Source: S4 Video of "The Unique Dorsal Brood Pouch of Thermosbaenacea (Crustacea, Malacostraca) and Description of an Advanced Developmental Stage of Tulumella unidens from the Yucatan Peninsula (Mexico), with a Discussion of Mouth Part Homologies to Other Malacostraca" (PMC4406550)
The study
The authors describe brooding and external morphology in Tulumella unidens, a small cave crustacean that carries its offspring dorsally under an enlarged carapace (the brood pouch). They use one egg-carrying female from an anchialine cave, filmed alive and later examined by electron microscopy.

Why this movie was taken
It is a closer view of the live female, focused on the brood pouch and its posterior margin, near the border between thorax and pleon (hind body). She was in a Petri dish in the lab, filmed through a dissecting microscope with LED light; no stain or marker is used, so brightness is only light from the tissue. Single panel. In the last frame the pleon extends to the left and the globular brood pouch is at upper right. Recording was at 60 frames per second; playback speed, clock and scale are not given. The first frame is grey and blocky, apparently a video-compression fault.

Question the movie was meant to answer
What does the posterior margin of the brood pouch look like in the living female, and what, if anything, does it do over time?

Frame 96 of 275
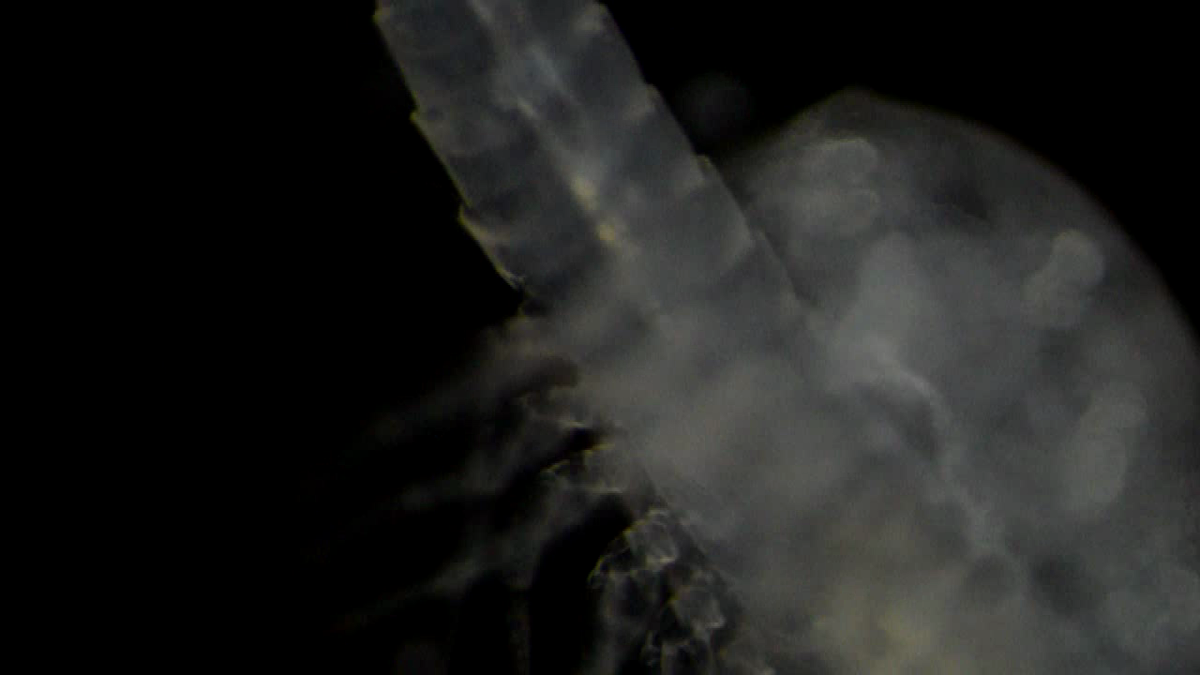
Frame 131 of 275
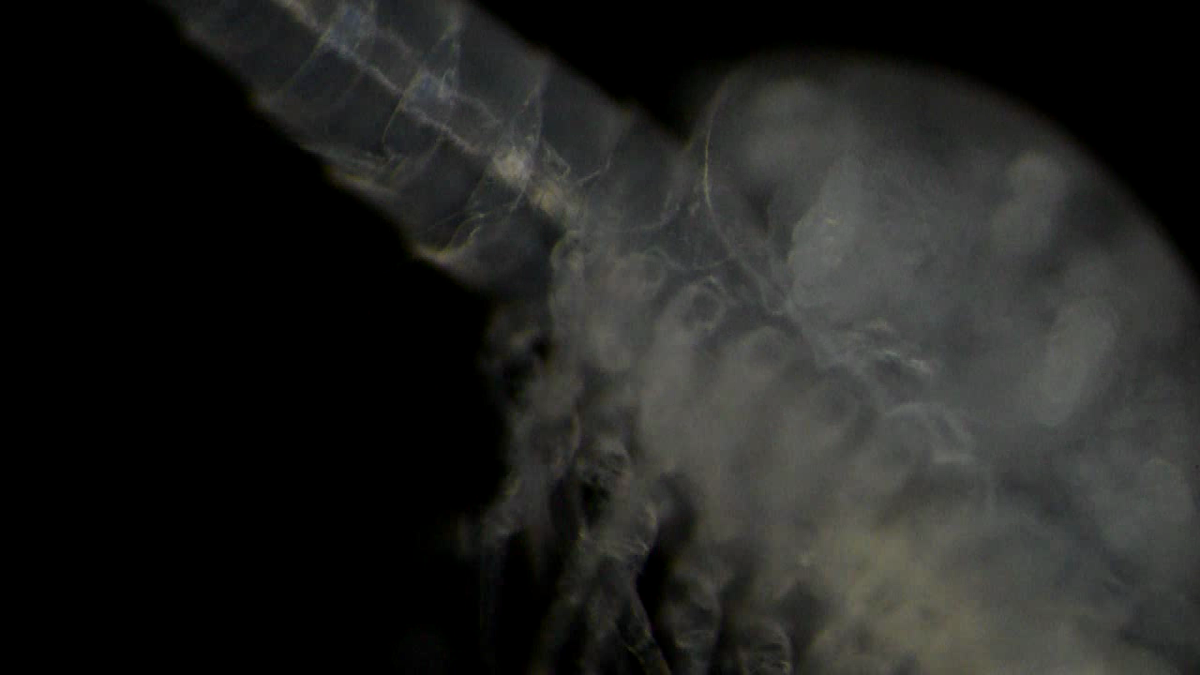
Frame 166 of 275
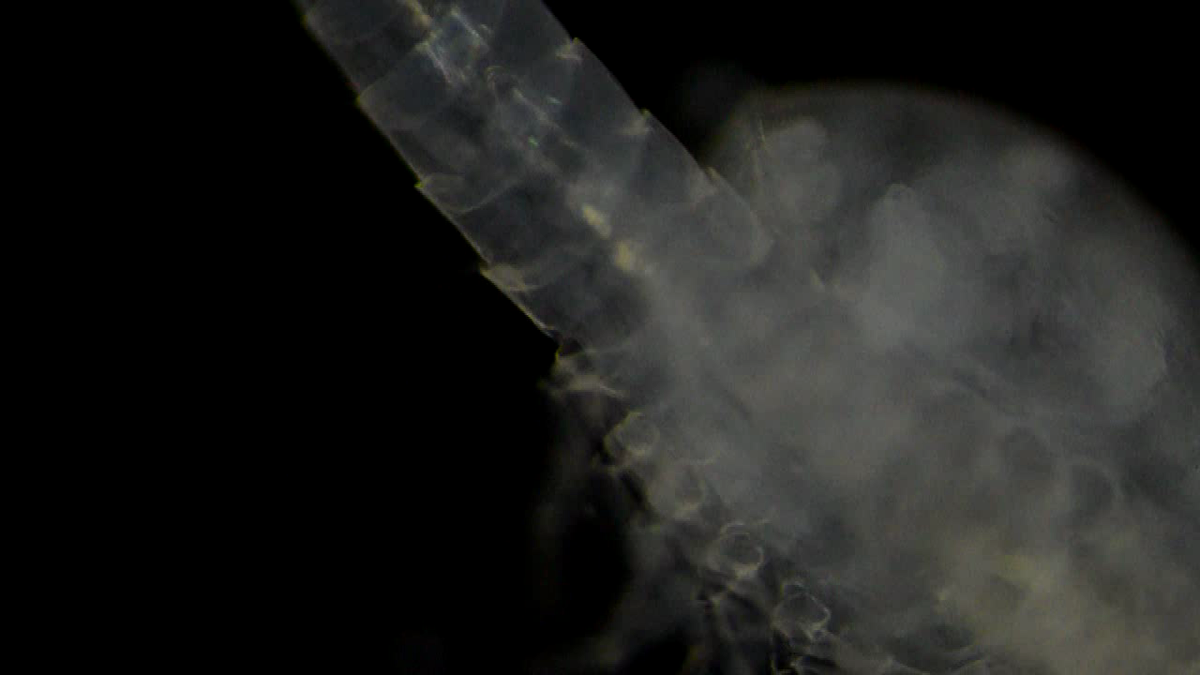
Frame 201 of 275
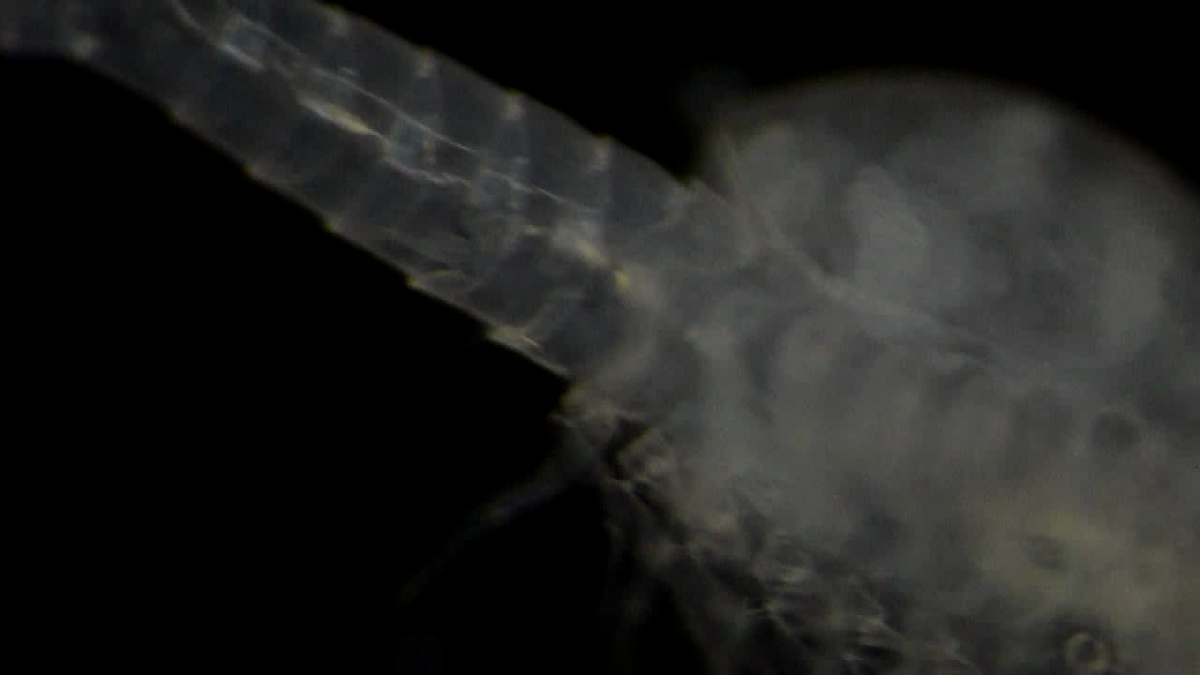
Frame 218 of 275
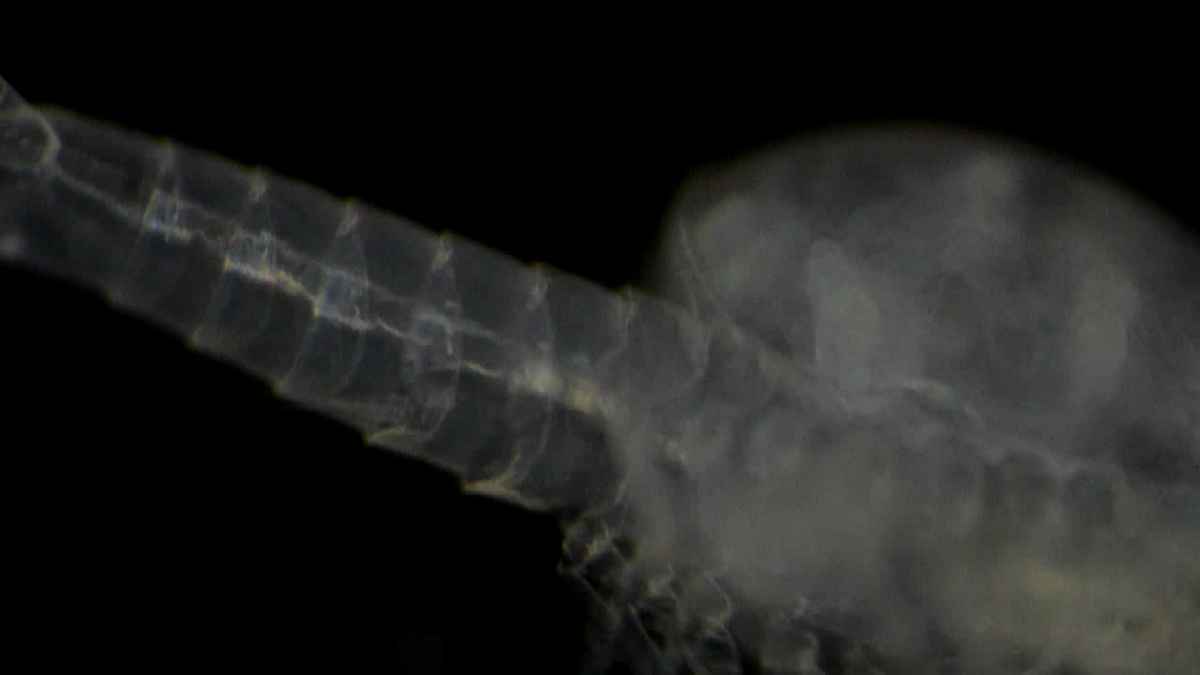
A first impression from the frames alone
A wavy, curled thin edge over the back, distinct in appearance from the smooth sloping rear margin. Seen: a fine strand appears along the back at about 96-110, resolves into several curled edges at 118-134, is weaker by 149-166, returns as a bright arch near 220-228 and is a long, thin, partly double-lined arch at 275. It lies beside the same pale body each time, so it is probably a lasting structure. Established: in thermosbaenaceans the carapace chamber is considered respiratory and is thought to be ventilated by maxilliped epipods. Inference: it could be a lateral carapace margin, a fold of the carapace's inner wall, or a thin epipod reaching back among the brood. An epipod would put a ventilating organ directly against the embryos. The background does not explain it.

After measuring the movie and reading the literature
Wavy pouch line is a loop, origin unsettled
The wavy bright line beside the embryos is real and recurs in 2 of 3 other films of the same cave-crustacean female, but there it opens into a shape-changing closed loop, which fits a water-surface or dent rim on the pouch wall better than a breathing organ, although its depth and cause could not be proved.

The first reader saw a thin, wavy edge along the back beside the largest pale body. The edge is real: strand at 96-108, curled strands at 112-134, little at 165-204, an arch from 220 that becomes crisp at 275. It is separate from the smooth rear margin.

What it is remains untested. No measurement here gives its depth. A focus test came out mixed: in S3 its sharpness did not follow the near spines overall (rho 0.05), only over 4-frame changes (0.46, similar to the legs at 0.50), and in the main movie it did not follow the rear margin (-0.15). Colour did not help, and automatic segmentation failed.

What is seen in the paper's other movies still narrows the choice. A corresponding line appears in 2 of 3 opened, all of one female. In S3, 16 of 16 sampled frames show a jagged loop or arch on the pouch flank with a clear window through which an embryo is seen. It travels with the body, but its outline changes. In S1 it is absent at 226-230 and clear by 233-234 as she turns. S2 shows none in the sampled frames. That the S4 edge and the S3 loop are one feature is inference from position and look.

A closed loop is not the shape of an epipod. The paper draws the maxilliped epipod as a simple blade, and the opened brood chamber shows only short lobes of about 120 micrometres, against a loop of about 0.4 of the carapace length. It is not simply the carapace margin either, which S3 shows separately with its spines. Two explanations remain close. One is a water-surface contact line on the uppermost part of the pouch: the line lies near mid-silhouette in 6 of 6 hand-read views, but these were chosen because it shows. The other is a shallow dent of the thin wall, lit along its rim, which would also travel with the body. The scanning micrograph shows a wrinkled flank with no raised loop, but drying may have changed it.

The text I read does not mention the feature, yet it is visible, unlabelled, in Fig 1G and 1H. Searches found no description; small animals trapped at the water surface are known in general.

Verdict: observation confirmed. Of the reader's options, a carapace fold remains possible; the epipod is unlikely. An optical effect is my best single guess, at about 40%. Fixed-focus filming in deeper water would decide: a contact line would vanish, a dent would stay.

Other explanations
1. Dent or buckled fold of the thin carapace flank, lit along its rim (about 33%). FOR: recurs in the same region, travels with the body, changes as she flexes; SEM shows a wrinkled carapace. AGAINST: no loop fold on the SEM flank, though drying may erase or create folds; absent in sampled S2 frames.
2. Air bubble or film held in or on the pouch (about 10%). FOR: closed bright rim, clear window. AGAINST: jagged, deformable outline. Glitter in Fig 2A does not decide it.
3. Lateral carapace margin or tergite edges (about 7%). AGAINST: S3 shows the margin with spines separately. The lower strand in S4 may still be one of these.
4. Torn brood sac or another internal membrane (about 6%). The paper cites degenerating egg pouches in Thermosbaena; depth unproved, so not excluded.
5. Maxilliped epipod or other ventilating organ (about 4%). Fig 9C draws the Tulumella maxilliped epipod as a simple, setose, tapering blade, not a loop; the extra lobes in the opened chamber are about 120 um, against a loop of about 0.4 carapace length, roughly 500 um by the SEM bar (approximate). No free tip and no beat seen; beat not measurable.

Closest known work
PMC4406550 (source, opened) is nearest: the same loop is visible in its Fig 1 without comment. Left as new is only the note that S4's wavy edge and the S3/Fig 1H loop look like one feature. PMC5098992 (opened): says some aquatic invertebrates, including some crustaceans, have hydrophobic surfaces and are trapped at the water surface; same general physics, but it measures kinorhynchs and shows no line on a brood pouch. PMC12481149 (opened): genome paper stating only that gravid Tethysbaena carry a dorsal pouch. PMC7672030: seen in a listing, not opened. Five searches gave nothing on such a line; Wagner 1994 was not read.

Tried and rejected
Automatic S3 loop segmentation: caught fragments, traces discarded. Blue/red colour as a test of reflection: not discriminating. Focus test: did not confirm near-wall depth, mixed correlations, so my earlier by-eye statement that the loop is as sharp as the near spines is withdrawn as evidence. Compression noise: rejected, since the feature persists over many frames and in two other movies. Beat, flow and fixed-focus tests cannot be run on these movies. Silhouette position is hand-read, only in frames where the line shows.

